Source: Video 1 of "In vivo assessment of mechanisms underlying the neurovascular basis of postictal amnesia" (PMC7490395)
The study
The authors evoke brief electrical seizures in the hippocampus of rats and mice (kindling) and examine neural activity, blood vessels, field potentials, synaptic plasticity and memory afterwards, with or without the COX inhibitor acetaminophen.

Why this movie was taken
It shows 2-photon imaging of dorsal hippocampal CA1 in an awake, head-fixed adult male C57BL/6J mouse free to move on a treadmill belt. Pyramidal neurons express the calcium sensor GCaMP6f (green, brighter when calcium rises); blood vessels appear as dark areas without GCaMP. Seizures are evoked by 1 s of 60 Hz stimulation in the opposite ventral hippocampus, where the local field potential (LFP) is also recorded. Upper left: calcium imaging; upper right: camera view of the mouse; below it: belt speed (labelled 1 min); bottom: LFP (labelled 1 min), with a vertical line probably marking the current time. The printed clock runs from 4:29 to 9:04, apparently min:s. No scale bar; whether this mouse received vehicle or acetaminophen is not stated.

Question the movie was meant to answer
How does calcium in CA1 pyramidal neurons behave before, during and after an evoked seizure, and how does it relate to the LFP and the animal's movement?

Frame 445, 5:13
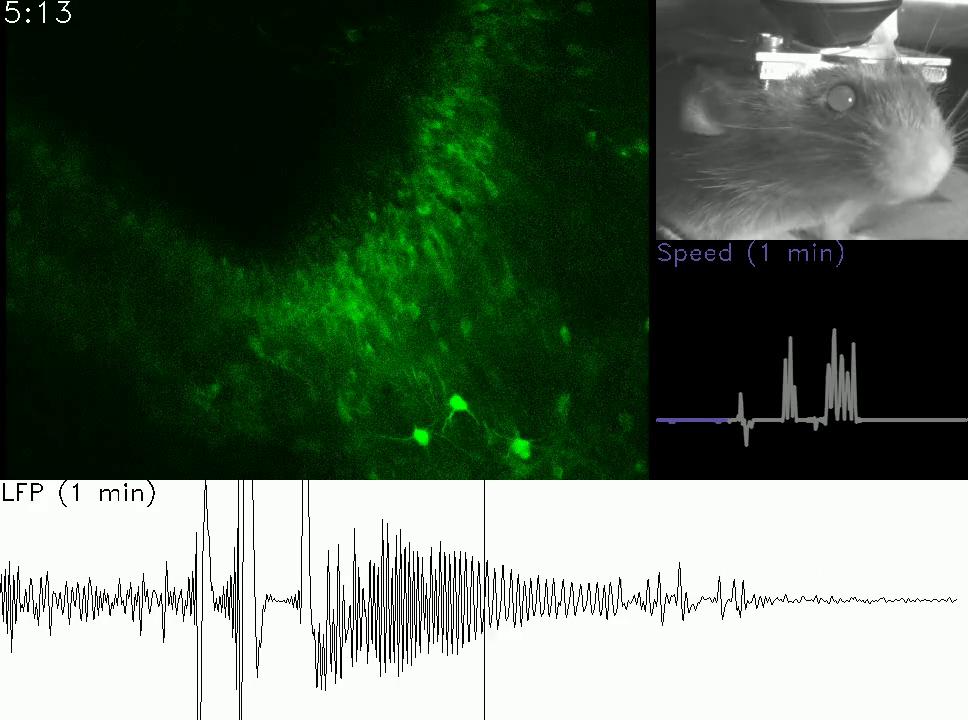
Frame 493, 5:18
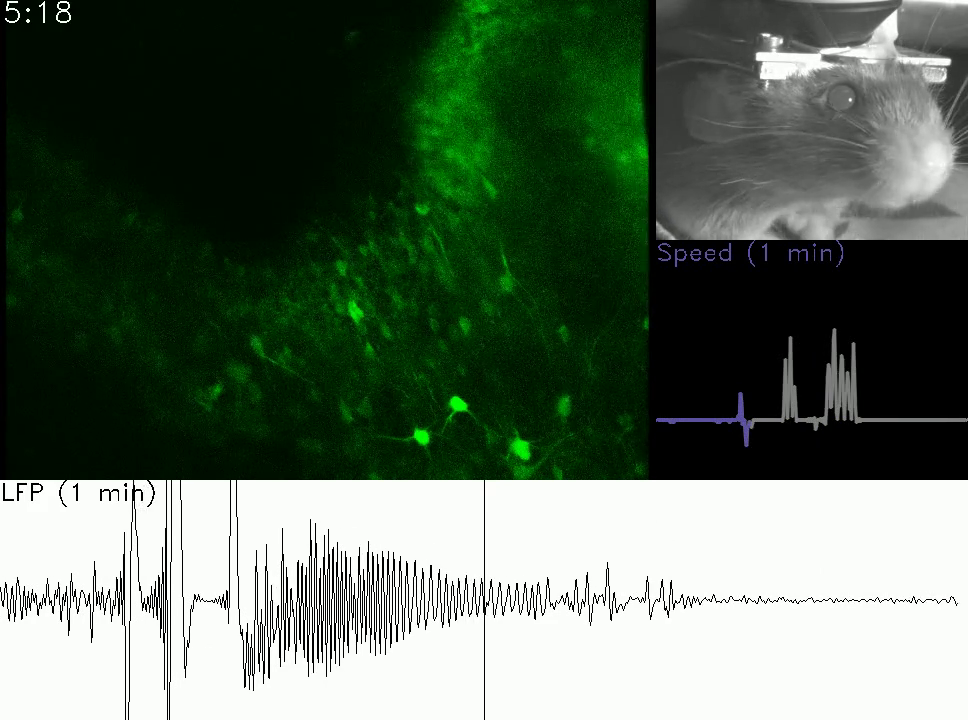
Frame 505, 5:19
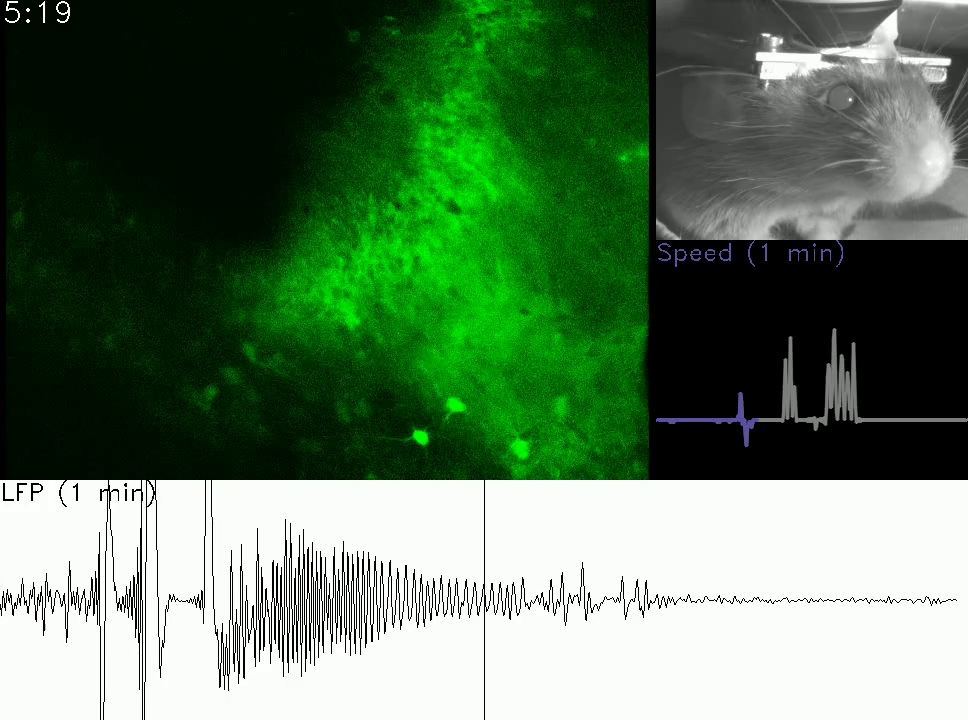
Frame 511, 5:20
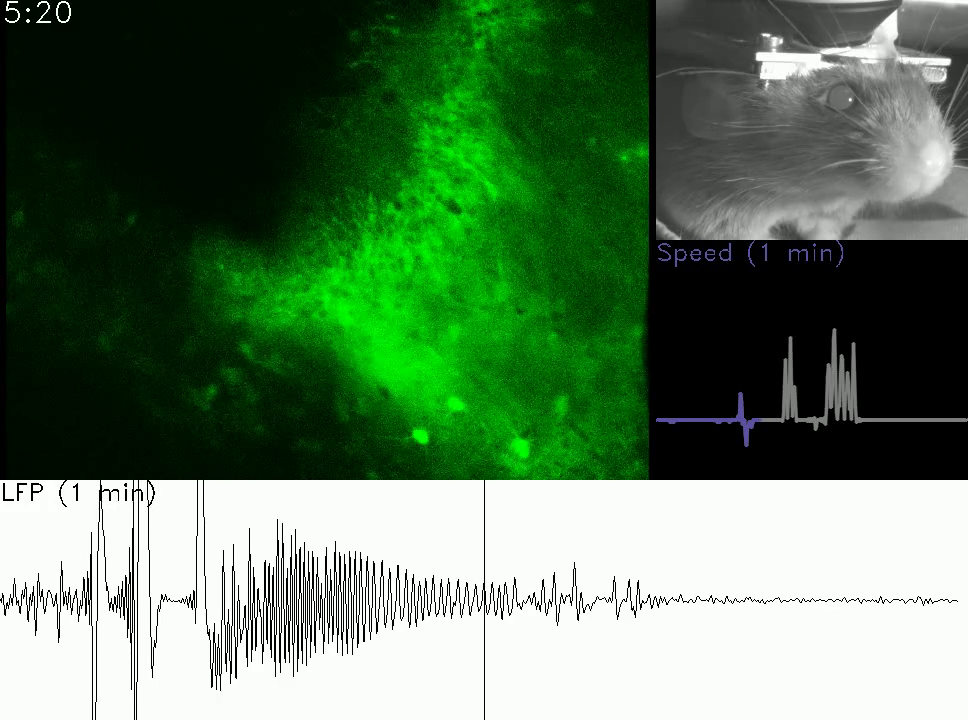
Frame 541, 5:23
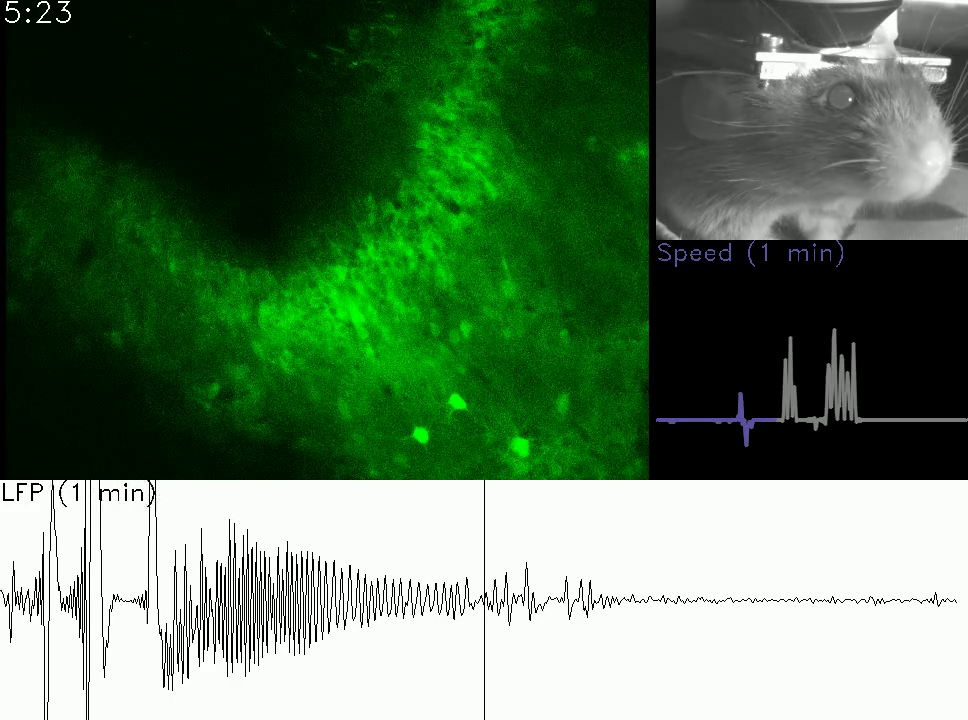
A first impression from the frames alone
A contiguous calcium wave crosses CA1 late in the seizure, while the opposite ventral rhythm carries on unchanged at first. Seen: after the first recruitment has largely faded, a sharp-edged GCaMP6f front sweeps somata and neuropil from about 5:17 to 5:23. Tissue ahead of it stays dim and the outlying cells hold position. The ventral LFP shows only small regular waves. The earlier estimate, scaled by soma size, is about 0.1–0.2 mm/s. Established: spreading depolarizations can follow seizures and silence tissue. Inference: this is a local spreading depolarization, or a slow secondary seizure front, in the hemisphere opposite the stimulus. The background mentions no such wave. It could account for the later CA1 silence better than the seizure discharge itself.

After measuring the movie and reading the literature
Known calcium wave sweeps hippocampus as seizure ends
As an evoked seizure fades, a bright calcium front crosses the imaged part of the mouse hippocampus in about five seconds; it is real, but the source paper already reports, maps and measures it and calls it consistent with a spreading depolarization.

First the limit. Whether this wave is a spreading depolarization needs a DC potential, potassium or spiking recorded in CA1. None exists for this movie, and the LFP shown is a differential recording from the other hemisphere. What follows is one event in one movie; its movement is seen, its cause inferred.

As the evoked seizure fades, a second and larger calcium event crosses dorsal CA1. The frames show a sharp edge moving from the upper right through the pyramidal layer and neighbouring neuropil into the left arm. I marked 199 soma-like regions using frames outside the sweep. In 191 of 199 the wave rises more than 6 baseline SD above the preceding trough, and in 197 of 199 it exceeds the seizure peak. Neuropil contributes to these signals. Neighbouring regions are reached in order (rho 0.97, plane-fit R2 0.86), far more tightly than during seizure recruitment (rho 0.55, R2 0.18). Per pixel, arrival runs from about 5:17.8 to 5:22.6, at 66-244 px/s depending on place. Unlabelled tissue stays dark and measured drift is at most 1.4 pixels.

Several results cut the other way. The distant LFP was already shrinking before the wave, so 'unchanged at first' means only that no abrupt step occurs; it turns irregular and flattens near 5:31. Seizure recruitment shares part of the wave's spatial order (rho 0.58), and three very bright cells are at the display ceiling, so are uninformative. A slow local seizure front therefore remains possible, though a spreading depolarization fits the size, duration and contiguous spread better. That the wave causes the later CA1 silence is untested.

None of this is new. The authors cite this video for two phases, a synchronous seizure rise and a 'spreading wave' consistent with spreading depolarization, with three times the seizure's calcium area. Figure 1c labels it 'Wave' and sorts neurons by its arrival. Supplementary Figure 1 maps arrival by neuron, gives 0.1 mm/s, shows that acetaminophen delays it and reports one session of five without it. The nearest outside paper I opened, from 2016, describes a spreading CA1 calcium wave of about 1 cm/min after kainate.

What remains is timing: here the wave enters while the distant discharge is still visible, whereas the paper's example looks flat beforehand. One recording with a remote electrode makes this minor. Verdict: a correct observation and a plausible but electrically unproven interpretation, both already in the source paper.

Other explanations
1. Slow secondary seizure front in CA1 (about 12%): for, LFP activity of 14-58 px during and after the sweep and shared order with seizure recruitment (rho 0.58); against, much larger prolonged signal and paper-reported suppression and speed. Not excluded without CA1 electrophysiology.
2. Motion or focus shift (<2%): against, in-plane shift <=1.4 px (one patch) and ordered arrival. Axial shift was not measured.
3. Display gain or saturation (<1%): against, unlabelled area 10.2 to 10.9 and clipped pixels <=0.17%; it affects only a few very bright cells.
4. Metabolic or blood-flow change of fluorescence (<2%): against, a several-fold rise that travels; no second channel to test it directly.

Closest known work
PMC7490395 (opened, source): same video, same wave, same interpretation, with speed and group data. Left over: only a continuous pixel map and the overlap with residual LFP in this session.
PMC4770289 (opened passages; nearest outside paper): intense spreading CA1 calcium wave at about 1 cm/min after kainate in freely moving mice, no consistent EEG counterpart; differs in drug model and miniature microscope.
PMC13607438 (opened passages): DC-recorded spreading depolarization in rat cortex and hippocampus during pentylenetetrazole seizures; hippocampal events spatially limited and not thought to end the seizure; no calcium imaging; later publication.
PMC9087744 (opened passages): CA1 calcium imaging plus electrodes; its travelling wave is the low-frequency ictal wave; no spreading depolarization passage returned.
PMC7566700 (opened; searched for 'wave' and 'spreading depol'): no such wave in the passages returned.
PMC10445687 and PMC13360997 (abstracts only): seizures combined with spreading depolarization.

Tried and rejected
Motion, saturation, display gain and repeated frames do not explain the front. The seizure phase was tested with the same arrival measure at three matched thresholds and is much less ordered (R2 0.17-0.18 against 0.79-0.86), though its signal is smaller and slower, so the comparison is not noise-matched. Initial 6 frames/s timing was wrong and corrected. The automatic scroll check gave a usable shift in 2 of 6 intervals (97 and 96 px per 60 frames, matching 60 s across the panel) and an uninformative zero in 4. The post-seizure averages printed in a check used the wrong clock and are not used. Six literature searches found no closer report than the source.

